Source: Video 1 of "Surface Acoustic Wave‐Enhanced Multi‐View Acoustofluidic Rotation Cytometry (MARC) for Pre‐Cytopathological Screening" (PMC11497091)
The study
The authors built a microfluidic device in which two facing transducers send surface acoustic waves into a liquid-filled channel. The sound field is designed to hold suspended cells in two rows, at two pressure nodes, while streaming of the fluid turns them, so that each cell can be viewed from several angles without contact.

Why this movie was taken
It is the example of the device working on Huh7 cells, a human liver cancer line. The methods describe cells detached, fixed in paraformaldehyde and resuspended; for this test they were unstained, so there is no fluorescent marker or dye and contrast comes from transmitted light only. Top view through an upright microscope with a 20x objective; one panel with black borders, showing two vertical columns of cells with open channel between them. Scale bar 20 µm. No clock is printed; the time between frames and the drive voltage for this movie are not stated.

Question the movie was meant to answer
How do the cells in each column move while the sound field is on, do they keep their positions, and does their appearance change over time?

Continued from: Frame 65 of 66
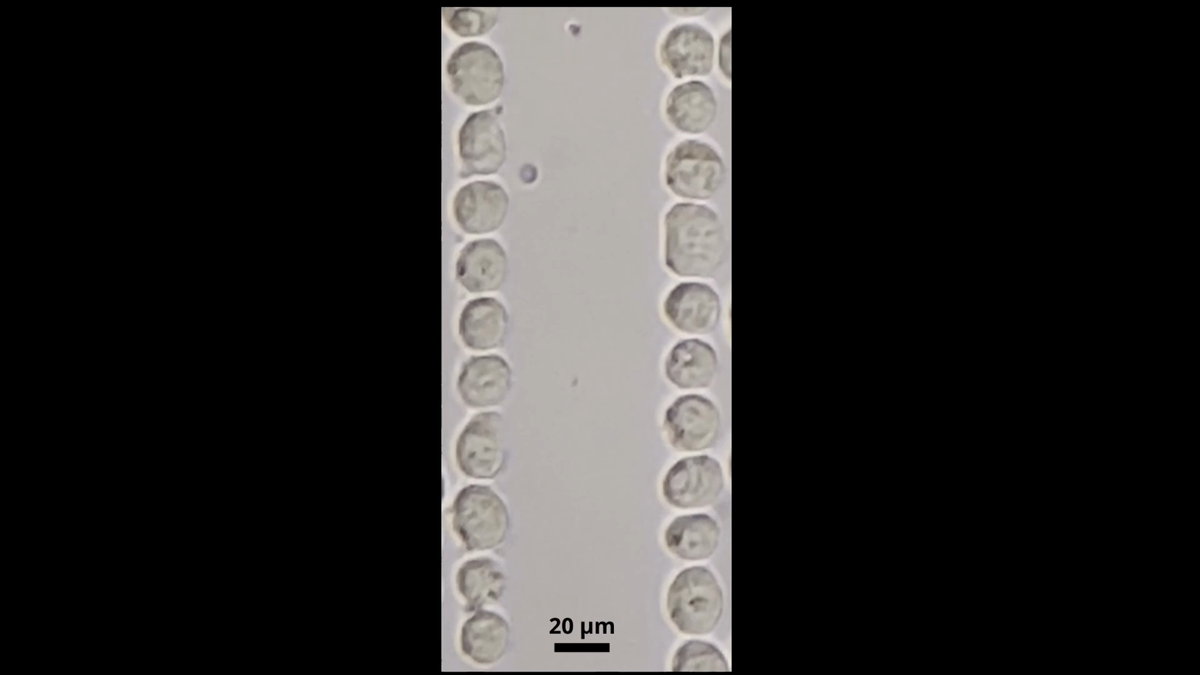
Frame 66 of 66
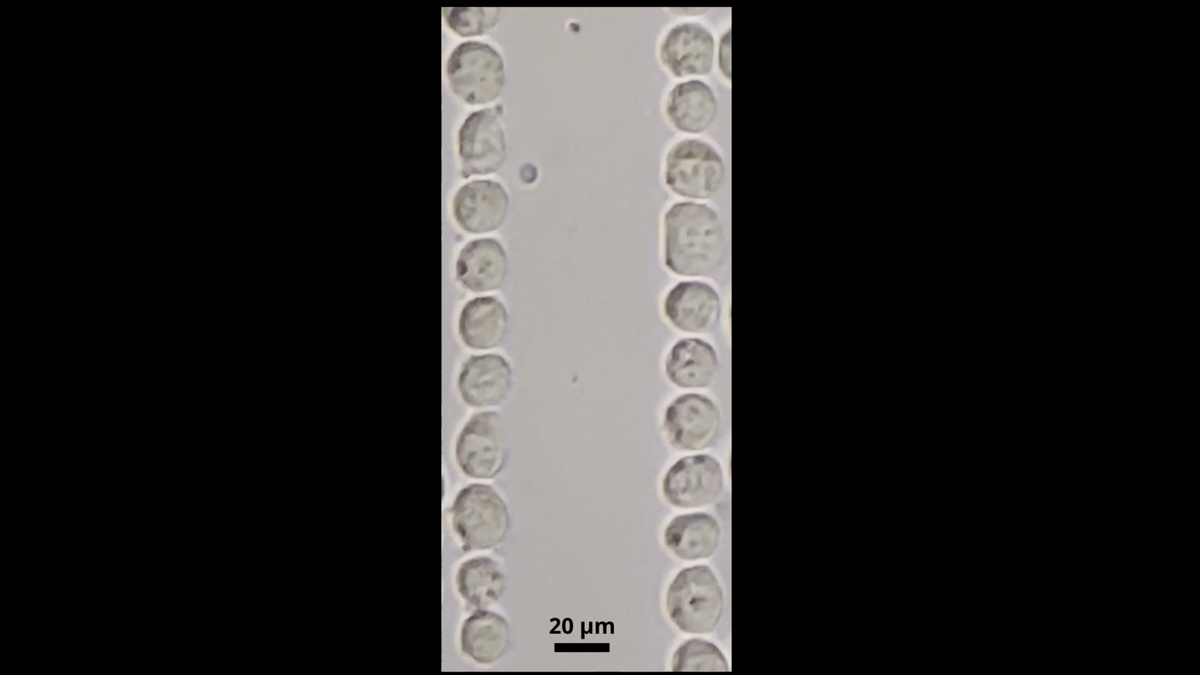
Streaming makes only a small further turn in this last step, and nothing suggests the fixed cells are deforming. Low in the half-moon cell's file, the fragment under the smaller cell shifts about 1.5–2 µm toward the channel and blurs into that cell's border, while two dark granules at the cell's channel-facing edge barely move. On the larger cell above, a small knob stands out more clearly at the outer lower edge, probably a surface bleb or attached debris turning into profile. The pear-shaped cell's probable nucleoli keep their spacing.

Across the whole movie, the cells keep their order, but each file slides back and forth by about 3 µm along its length, while small particles drift much farther; one moves about 1 µm here. The cells' appearance changes mainly because rigid bodies show successive faces, with views recurring after about 35–44 frames. Turns are quickest, about 35 frames, at the far end of the half-moon cell's file, and lengthen to 41–43 frames beyond that cell; the opposite file takes 42–44. Frame timing is unstated, so this gives no speed, and without depth information the files' relative direction of spin remains unproven.

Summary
These fixed, unstained Huh7 cells are passive bodies. By design, radiation force traps them at two pressure nodes and streaming turns them; the movie shows the result but not the forces. They stand in two files from frame 1 and keep their order to frame 66. They spin about axes lying roughly along the files, so probable nucleoli, granules and dense cytoplasm cross each cell and return. The half-moon cell passes edge-on near frames 1–2, 19, 40 and 56–57, its flat face lying alternately on the channel side and the far side. The elongated cell opposite does so near frames 9–10, 31–32 and 53–54, its width cycling between about 16 and 21 µm while its length stays near 27 µm. A flat cell passes edge-on twice per turn, so these cells take about 38 and 44 frames per turn. Across both files turns take 35–44 frames, so cells complete between one and a half and nearly two. Meanwhile small particles drift separately, one by more than 70 µm.

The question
The movie shows clearly that cells in both files rotate nearly in place, with recurring appearances: frames 1 and 36 match in several cells above the half-moon cell, frames 18–21 match 55–58 in that cell, and frame 10 matches 54 in the elongated one. Each file slides back and forth by about 3 µm along its length, and the files end displaced 1–2 µm in opposite directions. Appearance changes because new faces turn into view; I saw no lasting deformation. Without depth information, frame timing or a sound-off period, this movie alone can't establish relative spin direction, speed, or that sound causes the motion. The paper's voltage comparison supports a sound-driven spin: what look like these same cells appear there under a 12.5 Vpp label, cells at 7.5 Vpp change view much more slowly, and some at 17.5 Vpp repeat views after about 15 frames. That clip doesn't separate streaming from other torques.

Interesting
First, spin varies smoothly along the files. In the half-moon cell's file a turn lengthens from 35 frames at one end to 41–43 at the other; opposite, it shortens from 44 to 42. Neighbours of different sizes turn alike, so a gradient in streaming, or contact between cells, is likelier than cell size. The trend is measured, the cause a guess. Tracer beads and well-separated cells would test it.

Second, two cells are markedly flattened. Fixation may have preserved incomplete rounding after detachment, or the half-moon cell may be torn. I'm confident of the flatness, unsure of the cause. Membrane and actin staining with confocal stacks, comparing fixation times and live cells, would test it.

Third, the cell above the elongated cell keeps a dark cap at one end, beside a pale, probably nuclear region; the pear-shaped cell looks similar. This could be organelle clustering that survived detachment. Nuclear, Golgi, mitochondrial and lipid dyes would test it.

Fourth, three small particles drift the same way near mid-channel; one arriving later shifts about 12 µm sideways onto the others' line. Streaming may collect them, or they may be compressible, lipid-rich debris: particles more compressible than the medium move to pressure antinodes, while cells go to nodes [PMC3706277]. Lipid dye and tracer beads of known size and density, with sound on and off, would separate these.

